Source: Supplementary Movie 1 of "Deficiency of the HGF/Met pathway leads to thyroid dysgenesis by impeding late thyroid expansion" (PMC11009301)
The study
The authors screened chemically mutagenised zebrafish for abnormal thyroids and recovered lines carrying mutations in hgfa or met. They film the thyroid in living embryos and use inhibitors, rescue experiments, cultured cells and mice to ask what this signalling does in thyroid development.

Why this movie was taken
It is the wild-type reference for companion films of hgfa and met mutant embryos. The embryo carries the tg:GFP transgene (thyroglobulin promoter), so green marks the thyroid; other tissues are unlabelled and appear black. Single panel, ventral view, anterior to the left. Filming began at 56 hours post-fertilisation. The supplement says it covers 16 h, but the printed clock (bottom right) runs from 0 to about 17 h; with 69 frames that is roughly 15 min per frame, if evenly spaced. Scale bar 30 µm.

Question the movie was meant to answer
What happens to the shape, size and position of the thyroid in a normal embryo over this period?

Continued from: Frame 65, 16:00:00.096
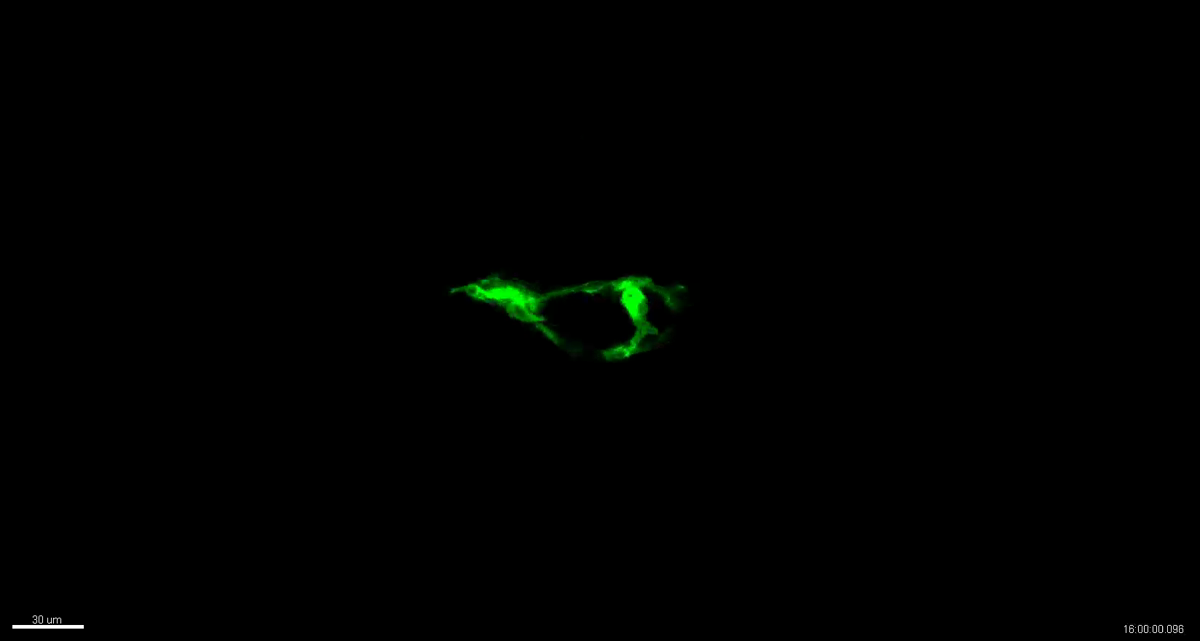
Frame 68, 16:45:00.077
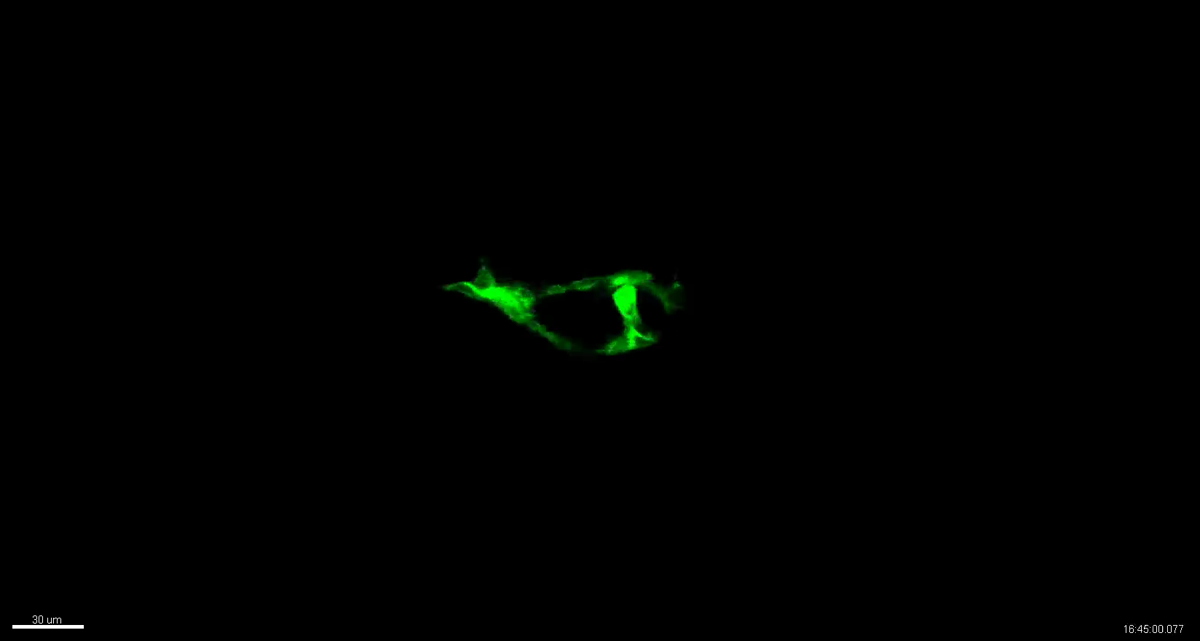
The thyroid cells keep their open ring connected while a protrusion grows out at the anterior end. There, a cell behind the tip sends a process sideways: a low bulge present since about 15:00 rises, with a faint speck ahead of it at 16:15, into a triangular, broad-based extension about 8-10 µm long by 16:45. Its gradual growth favours active protrusion, and shows that probing is not confined to the gland's long axis. The tip's roughly 3 µm advance is no evidence of migration, because the bridge and posterior end shift similarly.

GFP again fills the faded arm, faintly, so my suggested dark stretch was probably not a true separation.

The bridging cells persist. One compact, bright wedge now shows a sharper edge against the arm, and its stem ends in a forked foot on a broadening cell at the bend. Survival supports division, though two daughters cannot be clearly distinguished.

At nearly 73 hpf the gland spans about 100 µm, over twice its 43 µm at 2:15, as an elongated, connected network without a clear follicle lumen.

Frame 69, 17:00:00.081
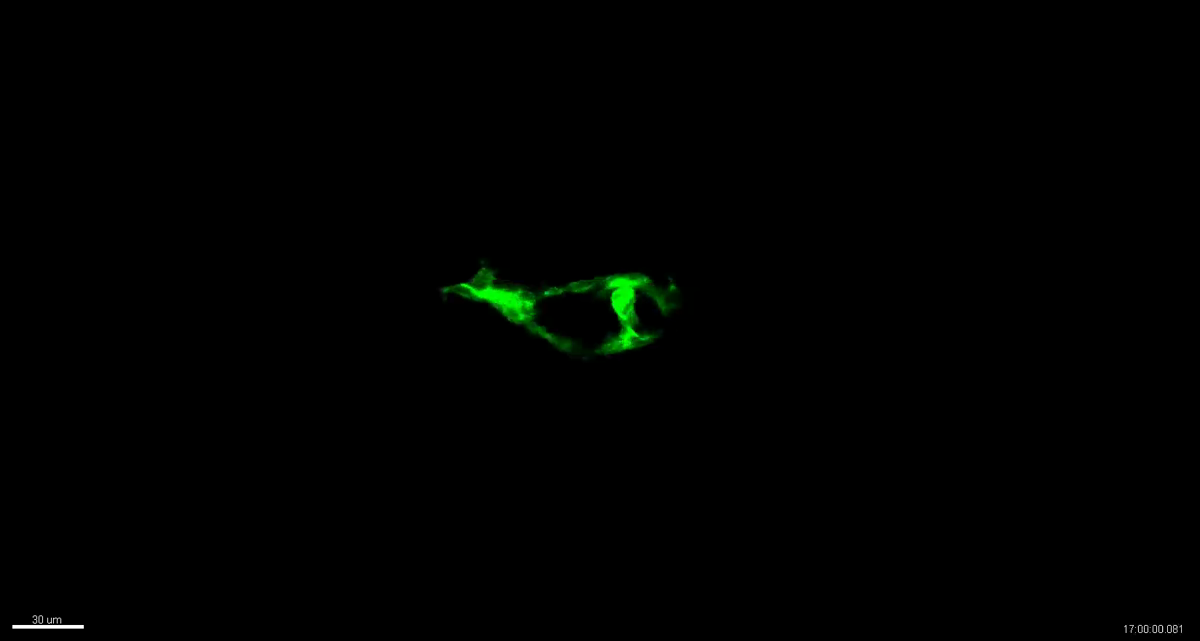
The thyroid holds its elongated, connected form over this last quarter hour, with cells adjusting their contacts but the gland gaining no length: both ends stay within about a micrometre or two and the span remains near 100 µm. Where the bridging cell meets the posterior arm, the dark edge between them is largely replaced by bright, continuous GFP, so the cell has probably spread against its neighbour, though slight blurring could also hide a boundary. The anterior sideways process becomes blunter without growing longer, and the faint arm stays just traceable.

Over 17 h, to about 73 hpf, this wild-type gland changes from a compact mass into an open ring of thin arms with a cell-filled anterior stem, lengthened mostly at its anterior end. Protrusion, elongation and rearrangement explain this better than drift, with one probable division contributing little. Summed GFP ends four to five times its starting level, so thyroglobulin promoter activity probably continues throughout. No clear follicle lumen appears. The movie does not show what drives the reshaping; the hgfa and met mutant films can test whether the spreading requires that signalling.

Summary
The thyroid here is a small group of epithelial cells reporting thyroglobulin promoter activity through GFP. Over 17 h they change from a compact mass into an open, mostly connected ring with an anterior stem. At 0:00 the main body is about 30 µm long, with two faint posterior arms. After an early shift of the whole gland, the arms fill out, anterior cells draw into a thin process (clearest from 2:30 to 3:45), and one posterior arm stretches into a chain by 6:45. By 10:30 a process from one arm joins the other across the dark gap. By 13:00 this link is broad, built from one or both sides, and the main cell mass has filled the anterior process. At 15:00-15:15 a bridging cell rounds up and becomes two-lobed, probably dividing, then respreads by 16:00. Summed GFP, steady or falling until about 8:00, then rises to four to five times its starting level. It rises in the mutant films too, so it does not depend on spreading; reporter accumulation is likely, but display settings are unknown. Fine detail is refreshed every 3 h in the compressed video, so thin processes that appear at 3:00, 6:00 or 9:00 may be older.

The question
Shape and size are answered clearly, position only partly. The 0:00 frame shows a compact mass, 6:45 a chain, 13:00 a ring, and 17:00 a ring with an anterior stem. Its span, including faint processes, grows from about 40 to 100 µm. This is spreading, not proof of greater tissue volume. The anterior tip gains about 55 µm, some 5 µm of it in the first whole-gland shift, and the brightest cells about 40 µm, while the faint posterior limit gains under 10 µm. Without labelled landmarks, migration cannot be separated from stretching by the growing head. Published fixed stages agree with the shape: at 72 hpf the gland extends along the paired hypobranchial arteries as an inverted Y (PMC8091578). Hgf-Met is not tested by this movie alone, but at the same scale the single hgfa and met mutant glands stay compact, ending about 30-40 µm long.

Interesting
1. The cells enclose an unlabelled space, first as a notch and later as a ring. They may be straddling a vessel or its branch point: fixed embryos show the thyroid surrounded by two hypobranchial arteries and the ventral aorta (PMC8091578). I am moderately confident that it is not a follicle lumen, but its contents are a guess. Filming with a kdrl vessel reporter, and with vessels absent or displaced, would test this.

2. A cell with active reporter probably divides while linking two arms and respreads without the link being clearly lost. Differentiated thyroid cells may thus proliferate while the gland stays connected. I am fairly confident of division, less so that contact is continuous. Nuclear (H2B) and membrane reporters in thyroid cells would show both.

3. Elongation is mostly anterior, yet cells probe sideways too, as at 16:15-16:45. In other zebrafish films, finger-like protrusions from the thyroid preceded collective migration of cells that formed new follicles (PMC10700497). Protrusion may be general, with surrounding tissue or a cue biasing net movement. The bias is clear here; its cause is not. Tracking cells against cartilage and vessel landmarks, with local actin inhibition in thyroid cells, could separate crawling from passive stretching.

